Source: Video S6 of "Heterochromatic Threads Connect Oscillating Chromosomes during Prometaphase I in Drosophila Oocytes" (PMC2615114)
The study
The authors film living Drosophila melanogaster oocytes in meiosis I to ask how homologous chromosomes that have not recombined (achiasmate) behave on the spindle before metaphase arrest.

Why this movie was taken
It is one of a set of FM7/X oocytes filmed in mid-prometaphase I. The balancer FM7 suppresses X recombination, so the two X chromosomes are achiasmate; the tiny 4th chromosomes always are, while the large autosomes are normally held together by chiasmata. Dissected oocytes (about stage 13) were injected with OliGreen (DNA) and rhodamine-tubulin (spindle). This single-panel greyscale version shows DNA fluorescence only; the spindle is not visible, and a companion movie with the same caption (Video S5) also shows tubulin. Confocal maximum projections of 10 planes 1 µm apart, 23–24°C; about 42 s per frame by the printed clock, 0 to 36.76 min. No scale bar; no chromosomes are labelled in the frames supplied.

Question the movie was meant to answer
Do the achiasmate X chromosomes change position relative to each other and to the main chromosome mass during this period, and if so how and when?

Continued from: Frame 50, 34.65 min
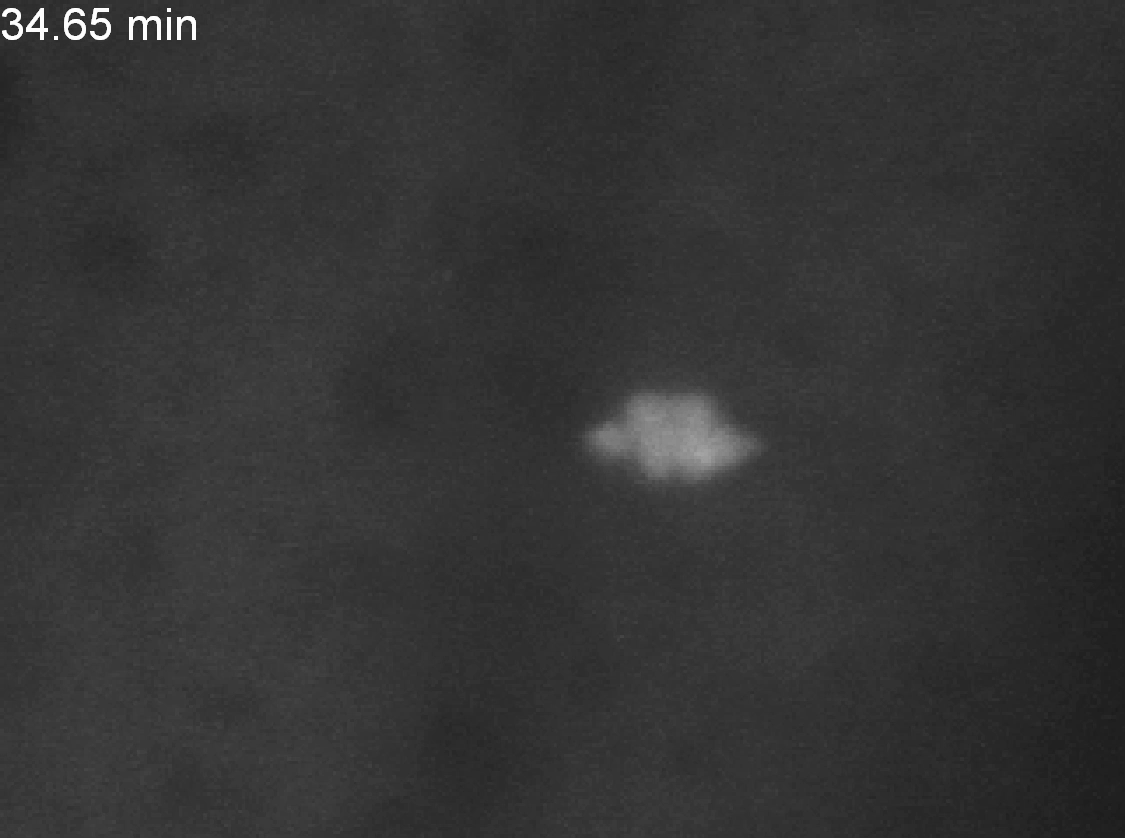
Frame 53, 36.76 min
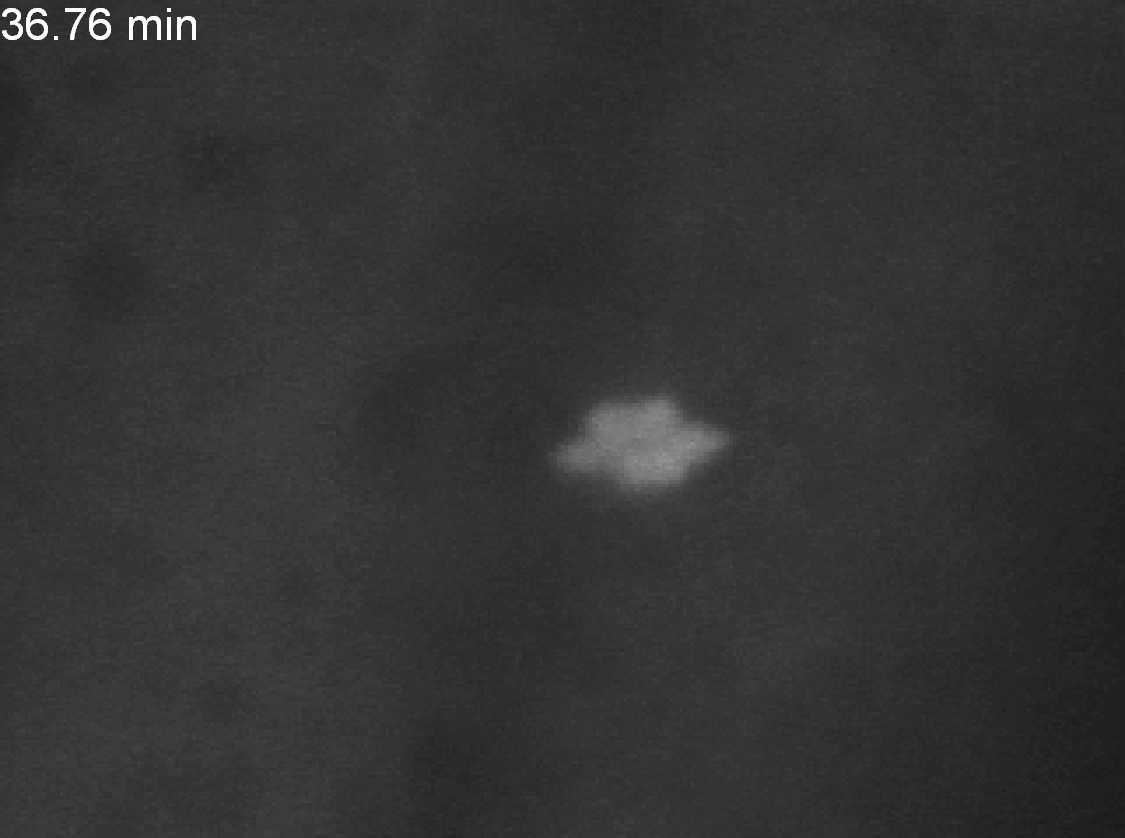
The chromosomes keep their new arrangement to the end: a broad central mass, probably autosomal bivalents held by their chiasmata, with a smaller lobe on each side. Overall length stays nearly constant, so neither lobe makes a net run poleward. The knob sinks partly into the mass at 35.36 min, then re-emerges as a taper by 36.76 min, while the opposite taper becomes better defined. The lobes and central mass tilt together by roughly 10°, and the tubulin companion film shows the spindle turning by about the same amount, so the whole spindle rotated rather than each chromosome moving separately.

These lobes may be the two Xs facing opposite poles, perhaps with the 4ths at their tips. Each holds about a tenth of the DNA signal, as one X should, but size and position alone cannot prove it. A compact mass tapering toward both poles resembles the lemon shape of congressed wild-type chromosomes (PMC3154956), although lobes this distinct and a hold this brief do not establish metaphase arrest. Overall, the movie supports repeated, reversible excursions of unlinked chromosomes: separation, rejoining, compaction and renewed protrusion. It does not show whether the Xs exchanged sides.

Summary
Without centrosomes, the fly oocyte builds its spindle around its chromosomes. Chiasmata let kinetochore pulls balance on the large autosomes. The achiasmate Xs and 4ths lack that link, so their positions probably reflect poleward pull, Nod's outward push from the poles and heterochromatic connections. None of these forces is visible here.

The chromosomes start strung out along a bipolar spindle (axis from the tubulin companion, Video S5). One X candidate, perhaps both Xs together, begins to separate from the main mass by 4.91 min and stays apart until about 11.5 min, while a probable 4th moves out and back. Contact returns by 13.62 min. The DNA then forms a three-body chain (18.53–19.93 min), which nearly breaks on the other side at 22.73 min and rejoins by 26.94 min. The array compacts into a block by 32.55 min. Small lobes then re-emerge at both ends and persist to 36.76 min, flanking a broad central mass. Overall, the chromosomes regroup repeatedly and reversibly, and end more compact than they began. In the X/X control (Video S13) the sampled frames show one chromosome mass throughout.

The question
Partly answered. A body that is probably X material changes position relative to the main mass: it is joined at 0.00 min, clearly apart at 10.12 min, and touching again by 13.62 min. It carries 27–30% of the DNA signal, closer to both Xs (about 24%) than one (about 12%). At the end, two lobes of about a tenth each lie on opposite sides. The simplest reading is that the Xs were out together, returned to the spindle middle, and then took opposite sides. The authors' title for this oocyte also says that the Xs return and then take opposite sides. DNA fluorescence alone does not prove it: the second X is never separately identified, and neither can be followed through the merging after 24.84 min or the block at 32.55 min. An exchange of sides is neither shown nor excluded. Chromosome-specific labels would give identity.

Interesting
1. The main mass does much of the moving. It draws back as the first gap opens (4.21–4.91 min) and supplies somewhat more than half of the closure (11.52–12.92 min), the X candidate supplying the rest. Autosomal bivalents may therefore shift or stretch too. Moderate confidence, because tilt could contribute. Tracking labelled autosomal and X centromeres in three dimensions would test this.

2. The chain's three bodies hold about 37%, 34% and 28% of the visible DNA, so neither end body looks like one X. Two autosomal bivalents in line with an X pair would fit, although autosomes this spread are uncommon in wild-type oocytes (PMC3154956). Low to moderate confidence, given projection. Chromosome-specific live labels, or FISH after fixing at this stage, would identify them.

3. The array shortens by over a third between 29.75 and 32.55 min and stays relatively compact, while the spindle in Video S5 loses only about a tenth of its visible length. This favours congression towards metaphase over tilting. Moderate confidence, because spindle ends are faint. Longer filming with three-dimensional length would test it, and reduced Nod function would test whether its push contributes.

